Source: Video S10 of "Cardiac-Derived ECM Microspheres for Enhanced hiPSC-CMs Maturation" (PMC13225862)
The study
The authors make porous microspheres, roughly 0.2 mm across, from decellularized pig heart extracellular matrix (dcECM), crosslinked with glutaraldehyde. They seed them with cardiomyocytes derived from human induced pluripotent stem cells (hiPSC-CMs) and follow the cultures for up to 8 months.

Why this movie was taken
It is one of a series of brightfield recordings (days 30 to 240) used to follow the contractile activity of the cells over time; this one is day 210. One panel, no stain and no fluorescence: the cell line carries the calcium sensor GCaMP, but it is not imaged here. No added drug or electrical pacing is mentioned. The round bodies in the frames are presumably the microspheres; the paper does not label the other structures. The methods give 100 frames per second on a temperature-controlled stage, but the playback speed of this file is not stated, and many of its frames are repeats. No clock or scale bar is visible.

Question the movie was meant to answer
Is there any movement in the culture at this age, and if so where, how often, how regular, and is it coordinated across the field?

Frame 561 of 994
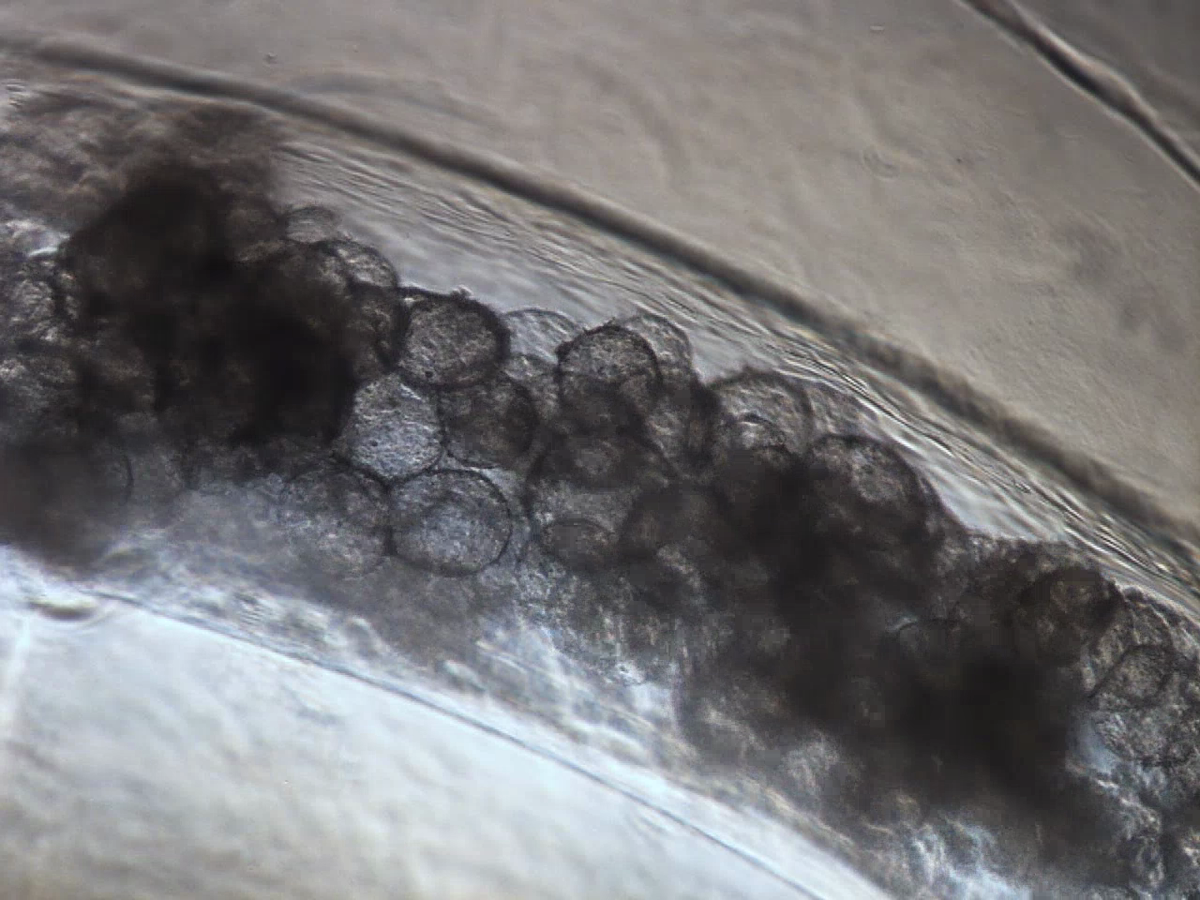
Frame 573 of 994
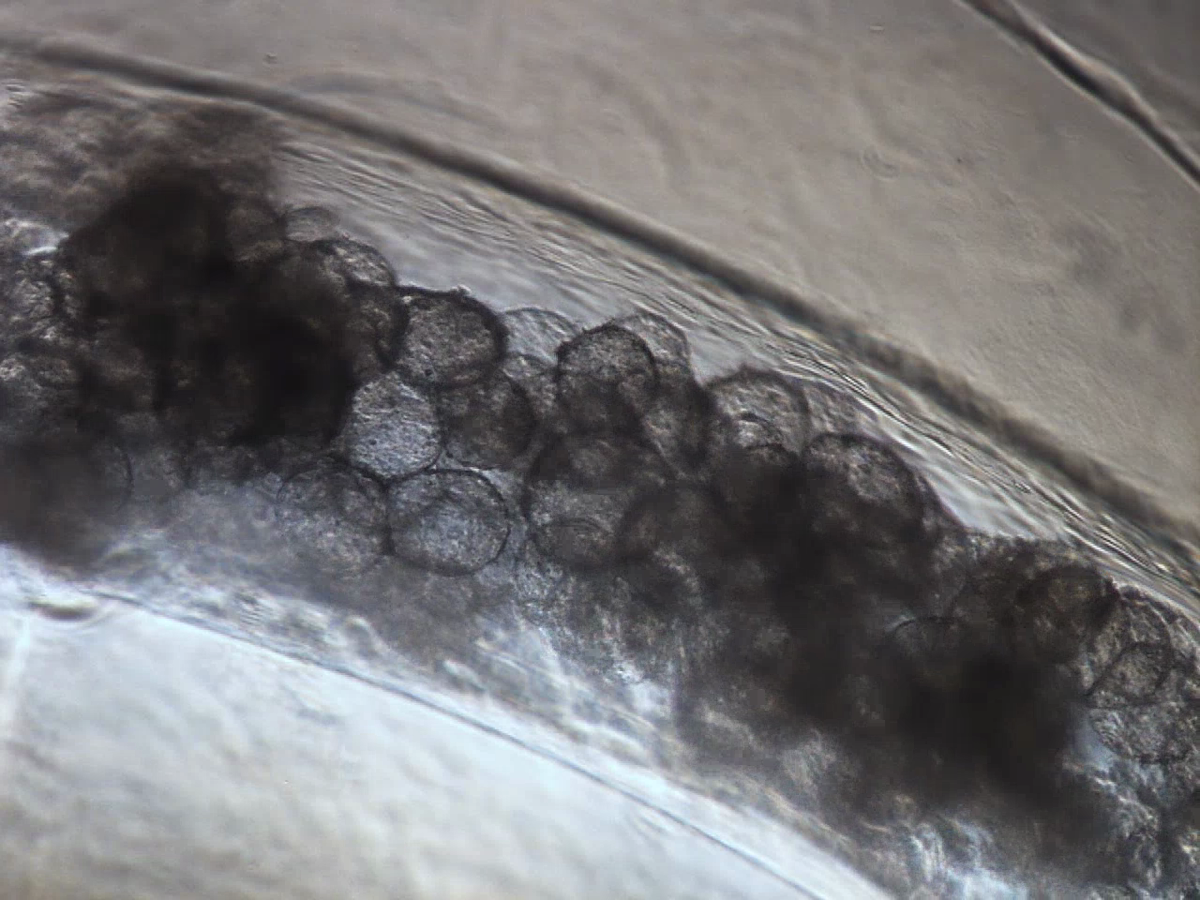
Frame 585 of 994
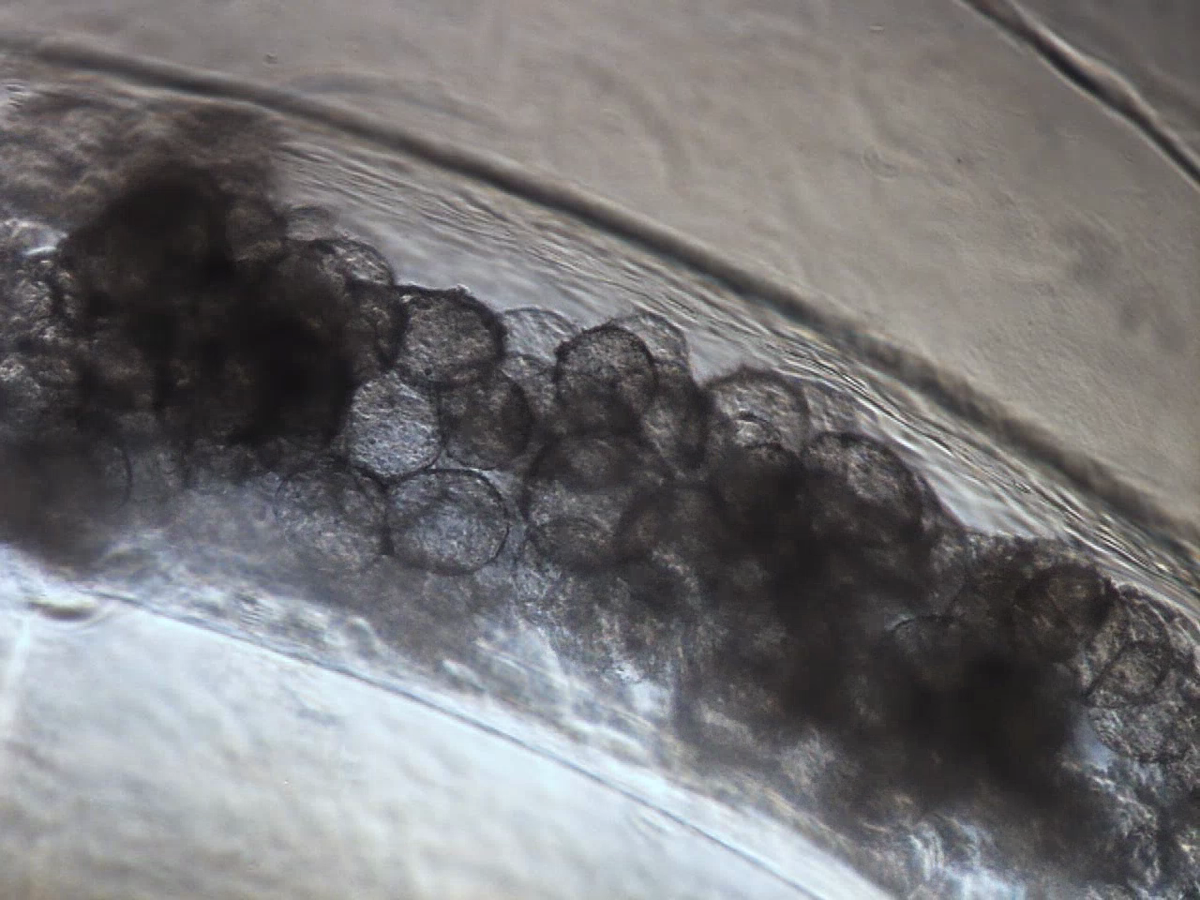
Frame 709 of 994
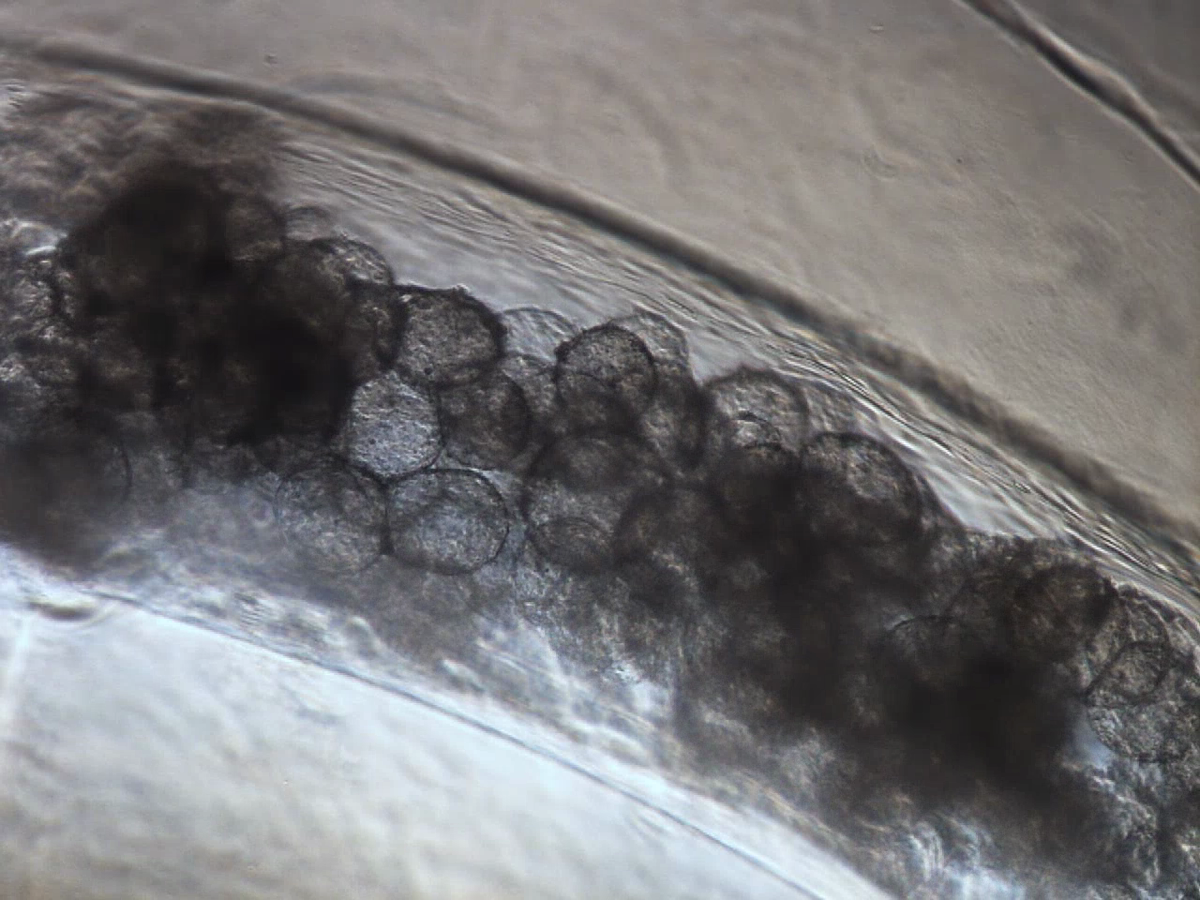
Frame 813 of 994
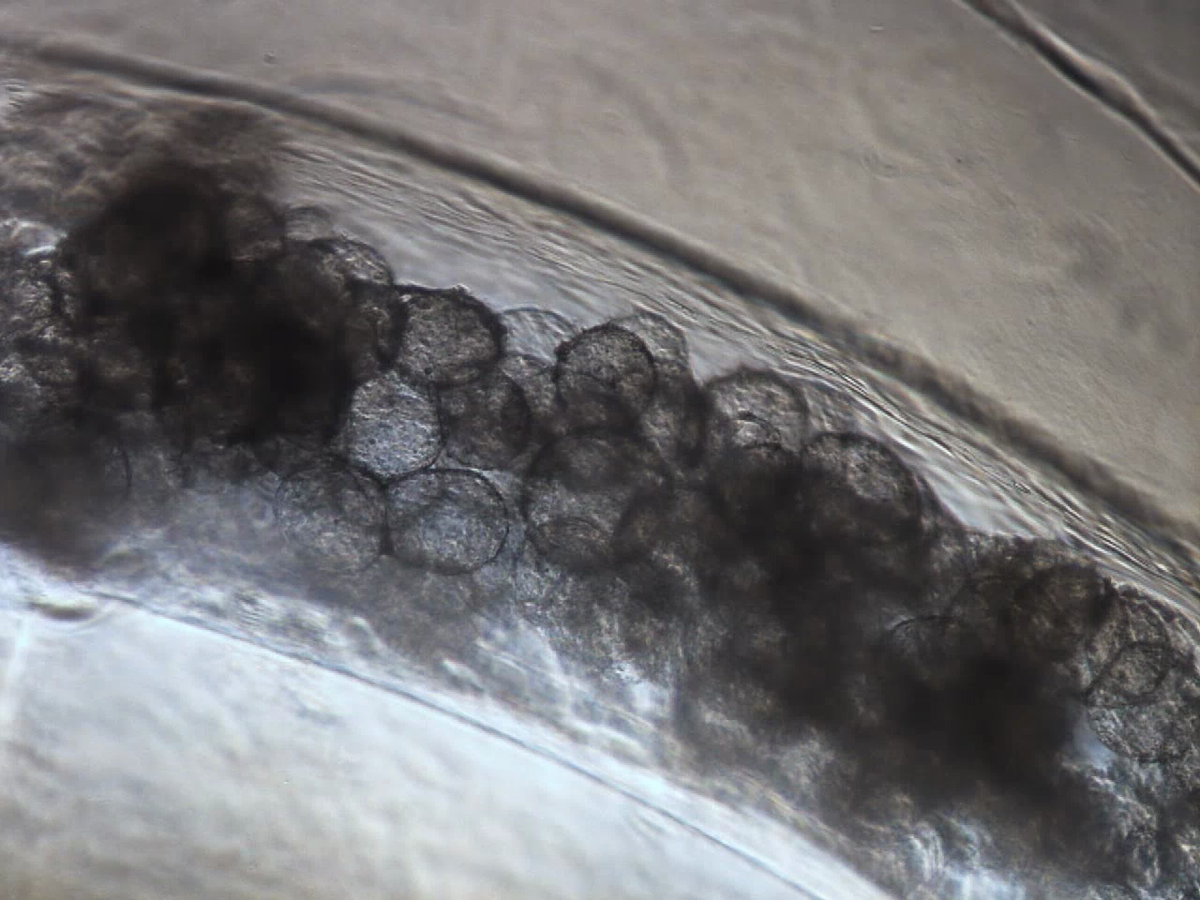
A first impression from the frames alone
At peak, no resolved part of the strip shortens along its length; the right half translates and the left half is stretched. Seen: at the peaks (about 259, 549, 829) displacement toward the right end is about eight hundredths of a sphere diameter on the left flank of the right-hand mass and also at the right end. It falls to about half or less beside the far-left mass and one or two hundredths in that mass. Inference: a flat plateau means little net shortening across the right-hand mass, and the falling slope means lengthening to its left. The net shortening probably lies beyond the right border of the field, or is out of plane or too fine to resolve. Alternatively, cells in the left part do contract but are overpowered and stretched, as weak segments can be in uneven heart muscle. Movement in this field may therefore say little about how many of its own cells contract.

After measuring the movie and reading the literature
Heart-cell clump narrows and bends beside stretched spheres
In all three beats of this seven-month heart-cell culture, the right-hand clump of spheres narrows by about one to one and a half per cent and bends while the spheres to its left are stretched by about one per cent, so the clump is not simply being carried along, although what drives it was not tested.

What moves in a heart-cell culture need not be what contracts. The first reader proposed that the right-hand mass of spheres merely slides, that the left is stretched, and that the real shortening may lie outside the picture. What drives the motion cannot be tested in brightfield; what deforms can.

The displacement profile holds in three of three beats: 7-9 px across the right mass, about half beside the left mass, almost none at that mass's edge. The spheres in between lengthen by about 1% each beat. Further left, lengthening is not distinguishable from zero, so 'left half' should read 'middle'.

Pure sliding does not hold. Along its axis the right mass keeps its mean length, but in three of three beats it narrows across the axis by 1.0-1.5% and rotates over half a degree. Its outer edge shortens by about half a per cent in every beat and patch size, so it bends. Filtering for texture, match quality and the dark core leaves the narrowing in place, smallest in beat 1, and a synthetic shortening of this size is recovered. The narrowing is clear in the left part of the mass and weak at its right end in two beats. The reader's own refutation test, shortening inside the field, is thus partly met.

My preferred account, at even odds, is that the right mass contracts, largely crosswise, and stretches the looser middle spheres. In all three beats narrowing exceeds the middle stretch in early rising frames. Three things speak against it: the right end leads, it lengthens along the strip while rising in all three beats, and in beat 1 narrowing passes its maximum before displacement does. A pull from beyond the right border therefore probably contributes, and could dominate. Rolling of a thick mass could mimic some narrowing. Whether the stretched cells are silent or overpowered is unknown.

In the four other ages opened, side-by-side shrinking and stretching zones repeat from beat to beat (r = 0.75-0.97) and vanish between rests. Non-uniform strain is therefore ordinary here; the particular plateau-and-tether layout was seen only in this field.

The paper does not analyse strain. Its traces are mean brightness in fixed windows, used for beat rate. Weak regions stretched by strong neighbours are known in cryowounded engineered tissue and modelled for hiPSC-CM monolayers. This is a new case of a familiar behaviour, useful chiefly as a caution about the readout. Calcium imaging of the strip, or cutting it between the masses, would decide.

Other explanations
1. First reader's: net shortening lies beyond the right border and the field is mainly towed (about 25% as the main cause; likely as a contribution). For: right end leads, full motion at the border, rising lengthening of x 900-1160 in 3 of 3 beats. Against: x 680-900 narrows with no clear lengthening (along +0.28/-0.08/-0.10%, sd ~0.6) and the outer edge shortens.
2. Rolling or tilting of a thick mass, narrowing by projection (about 20%). For: layers at different focus, match down to 0.7-0.8 at peak, in-plane rotation. Against: does not easily give the middle stretch. Depth not testable.
3. Tracking, codec or focus artefact (under 5%). Against: nulls, synthetic control, filters. The dark core is unreliable and differs between beats; excluding it leaves the result.
4. Middle and left cells passive, or active but overpowered: cannot be separated. The left has a minor axis of shortening (-0.7%, sd 0.25-0.36, 3 of 3) and sphA-sphC narrows 0.1-0.75% across (null up to +0.22%), which passive lengthening could also give. An upper-left patch moves ~3 px the opposite way (beats 1, 2): a second puller or a pivot.

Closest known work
Nearest: PMC11888419 (opened): cryowounded engineered rat heart tissue; remote zone shortens while the wound is stretched each beat. Same: shortening and lengthening neighbours. Differs: deliberate wound, tissue held lengthwise, no spheres.
PMC9299844 (opened): hiPSC-CM monolayers on rigid surfaces; model in which stronger cells shorten and stretch weaker ones. Same: proposed mechanism. Differs: cell scale, 2D.
PMC10965069 (opened): subdomain strain in hiPSC-CM bundles, extension versus compression discussed. Method.
PMC6895104 (opened): image-correlation strain in beating cardiomyocytes. Method.
PMC11348074 (title and abstract only): microcarriers for iPSC cardiomyocytes.
Left as new: only the case, i.e. an unwounded, months-old microsphere aggregate showing it, with narrowing and bending rather than lengthwise shortening.

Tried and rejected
Fine local strain maps show patchy several-per-cent spots, partly from overlapping layers and the low-contrast core; regional fits and sphere-to-sphere lengths were used for the claims. G-lowL changed sign with patch size and is not relied on. A check used frame 257 for beat 1 by mistake; a check repeats it at 269 and gives smaller values. A check failed numerically and was rerun, with rest-to-rest controls added in a check. Fine onset order not pursued: picture content changes about every 12 file frames, so each beat has about five distinct pictures. Searches: checks.

